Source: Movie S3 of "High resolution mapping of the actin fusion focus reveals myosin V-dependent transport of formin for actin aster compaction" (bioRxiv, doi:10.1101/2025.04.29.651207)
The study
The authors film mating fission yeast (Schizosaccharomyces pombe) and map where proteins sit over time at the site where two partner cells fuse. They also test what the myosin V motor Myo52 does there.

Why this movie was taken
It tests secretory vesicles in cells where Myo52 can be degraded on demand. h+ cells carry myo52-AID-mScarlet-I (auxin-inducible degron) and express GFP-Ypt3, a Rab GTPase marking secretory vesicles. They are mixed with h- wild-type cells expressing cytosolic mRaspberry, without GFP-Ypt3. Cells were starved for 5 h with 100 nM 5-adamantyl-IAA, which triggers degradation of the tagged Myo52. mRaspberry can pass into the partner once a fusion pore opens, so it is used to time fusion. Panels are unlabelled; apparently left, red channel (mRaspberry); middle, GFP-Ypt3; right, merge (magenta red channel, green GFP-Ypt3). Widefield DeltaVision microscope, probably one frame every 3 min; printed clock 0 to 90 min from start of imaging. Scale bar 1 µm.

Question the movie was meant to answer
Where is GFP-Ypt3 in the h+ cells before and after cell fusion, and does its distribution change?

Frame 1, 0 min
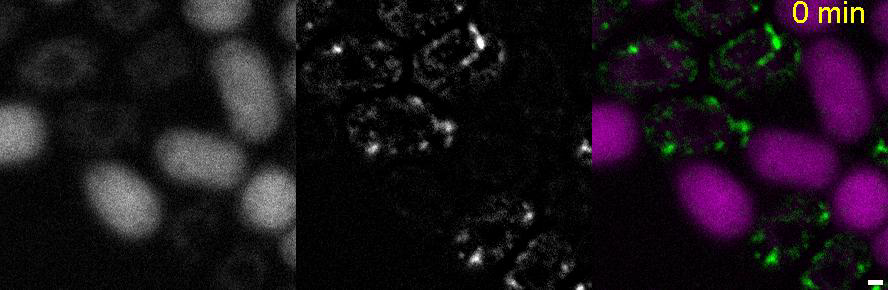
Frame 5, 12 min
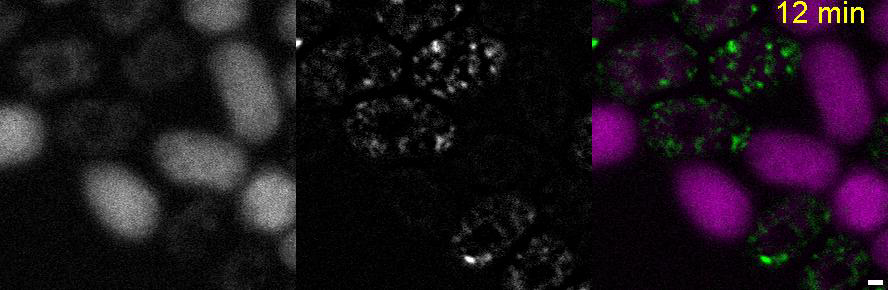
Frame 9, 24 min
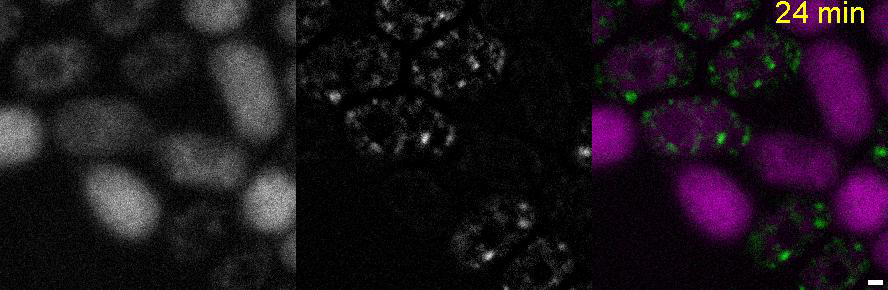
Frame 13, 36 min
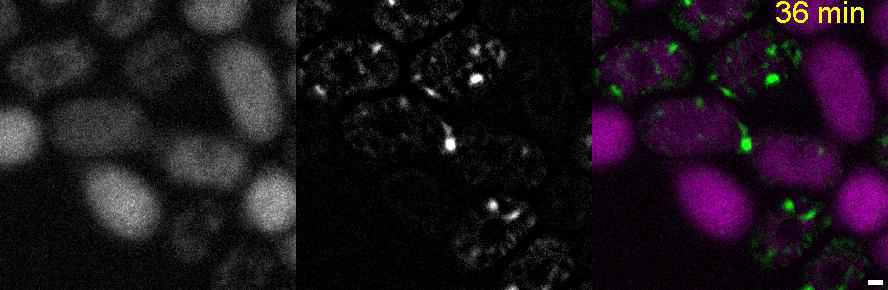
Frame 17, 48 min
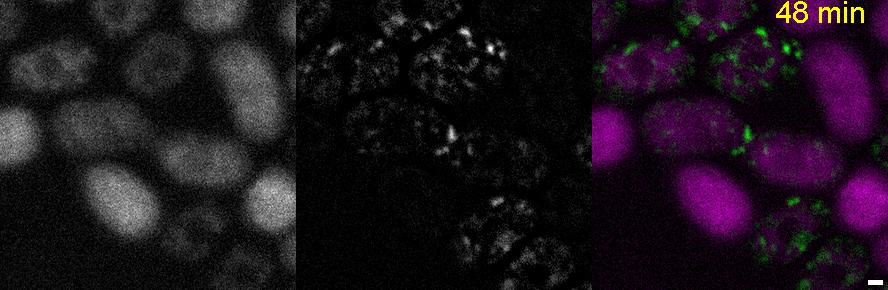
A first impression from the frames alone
A persistent Ypt3 focus forms only after the pore opens, several minutes behind soluble exchange. Seen: mRaspberry is faint in the h+ half at 21 min and clear at 24 min. Ypt3 is still scattered at 24 min, is present at the contact in every frame from 27 min, and forms one dominant focus at 36-39 min. Unfused h+ neighbours never hold a comparably steady site. Established: Myo52 carries secretory vesicles along actin to the fusion focus. Inference: untagged, degron-resistant Myo52 from the wild-type partner rescues transport in trans. The delay could be the time needed for motor entry, cable reorganisation and vesicle collection. Actin assembly factors or tethers entering from the partner would look the same.

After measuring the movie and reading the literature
Vesicles gather at yeast fusion site after opening
In the one mating yeast pair filmed here, whose left cell lacks its vesicle-carrying motor, vesicles gather steadily at the joining point only 4-7 minutes after the two cytoplasms begin to mix, as the authors already describe and attribute to motor supplied by the normal partner.

What cannot be settled comes first. This is one pair, the partner's motor is invisible, and no pair lacking the motor on both sides is shown. The timing is seen; its cause is untested.

Mating fission yeast deliver secretory vesicles to the contact with the motor Myo52. Here the h+ cell has had Myo52 degraded and carries GFP-Ypt3 on vesicles; its normal partner carries soluble mRaspberry.

mRaspberry begins to move at about 20 min by two fits (19.8±0.6 and 20.2±0.6). Ypt3 at the contact is unremarkable at 18-24 min (0.8-1.3 times the cell mean), 3.4-fold at 27 min and 5.9-fold at 36 min. The lag is 4-7 min in 1 of 1 pair. The best contact site stays above twofold for 20 frames, against 2-5 in five of five unfused neighbours. Ypt3 spreading into the partner inflates this; with a constant denominator it is 15 frames against 2-4.

'Only after the pore opens' is too strong. The contact was 2.6-2.9-fold enriched at 9-15 min, then lost it. That earlier run was slightly longer than in neighbours, though its average was within their range. The authors mention an occasional thin, wide localisation. What follows opening is the bright, lasting focus.

Partner Myo52 is the likeliest cause, about 70%. The undepleted example has the focus before fusion and this pair does not, and partner Myo52 is focused at the contact in other depleted pairs. Against it, a motor already waiting predicts little delay, and this focus peaks about 16 min after opening, when average normal foci have declined. A faint residual red focus in the h+ cell is not excluded, because partner light spills over the contact. Ypt3 enters the partner at 27±2 min, so pore widening could explain the lag; exocyst or other tethers also remain.

The finding is in the source paper. The Movie S3 legend gives recruitment by partner Myo52 from 27 min and mRaspberry transfer from 21 min, and Fig 3C apparently shows this pair. The text says 'immediately', which this movie and panel do not show.

After 48 min the signal usually lies on two sides of the neck (12-14 of 15 frames), but two peaks also occur in 3-5 of the first 9 frames. Neck signal and expansion are known in normal zygotes (PMC7815208). I claim nothing new from it.

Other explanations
1) Other partner factors (tethers, exocyst, actin assembly) gather vesicles without Myo52. For: Exo70 still localises in depleted cells and the authors propose capture by exocyst. Against: Fus1 already focuses near-normally in depleted h+ cells (Fig 6A-B), so actin assembly does not seem limiting. About 15% as main cause. Untested here.
2) Pore widening gates vesicles (about 60 nm, Fig 7 legend). For: Ypt3 enters the partner from 27±2 min, near focus onset. Against as sole cause: passive passage does not explain 3-6x enrichment. About 10% as main cause; compatible with rescue and a plausible cause of the lag.
3) Chance return of the intermittent 9-15 min enrichment. Against: 15-20 frames above 2x versus 2-5 in 5 of 5 neighbours; a rise from three low frames to above 3x happens in under 0.8% of neighbour site-frames. About 3%.
4) Focus or display artefact. Against: neighbours do not brighten together. Out-of-plane focus at 21-24 min not excluded. About 2%.

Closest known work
Nearest: source preprint 10.1101/2025.04.29.651207 (opened, passages and figures): apparently same pair, same times, same explanation. Left as new: only that the delay is measured with neighbour controls and conflicts with 'immediately'.
PMC7815208 (opened, passages): the fusion focus disappears after fertilisation, wild-type Scd2 and Myo52 are restricted to the neck then disperse, and the neck expands. Differs: no Myo52 depletion, Ypt3 or lag. It makes the neck signal ordinary. It also uses degrons that meet their target only after fusion.
PMC5409535 (opened, passages): focus formation; says the pore expands and the neck is remodelled. No partner rescue or Ypt3 timing in passages read.
PMC9671092 (opened, passages): Fus1 condensation and vesicle focus; no partner rescue in passages read.
PMC4833314, PMC3386988 (abstracts only, not opened): myosin V carries vesicles and exocyst on actin cables.

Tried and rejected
Drift and global brightness change as causes. Dilution of the denominator as the whole cause of persistence: it explains part (20 down to 15 frames). Chance clustering, by the same test in five neighbours. Slow red rise in the h+ half after 48 min as continued exchange: unfused neighbours also rise, 25 to 66 and 15 to 35. Focus glow as the source of GFP in the partner: the far half rises too, an unfused h- cell does not. Neck split as a finding: two peaks also occur before the focus, and neck signal is known. Published post-fusion Ypt3 lag: none found in a limited open-access search.

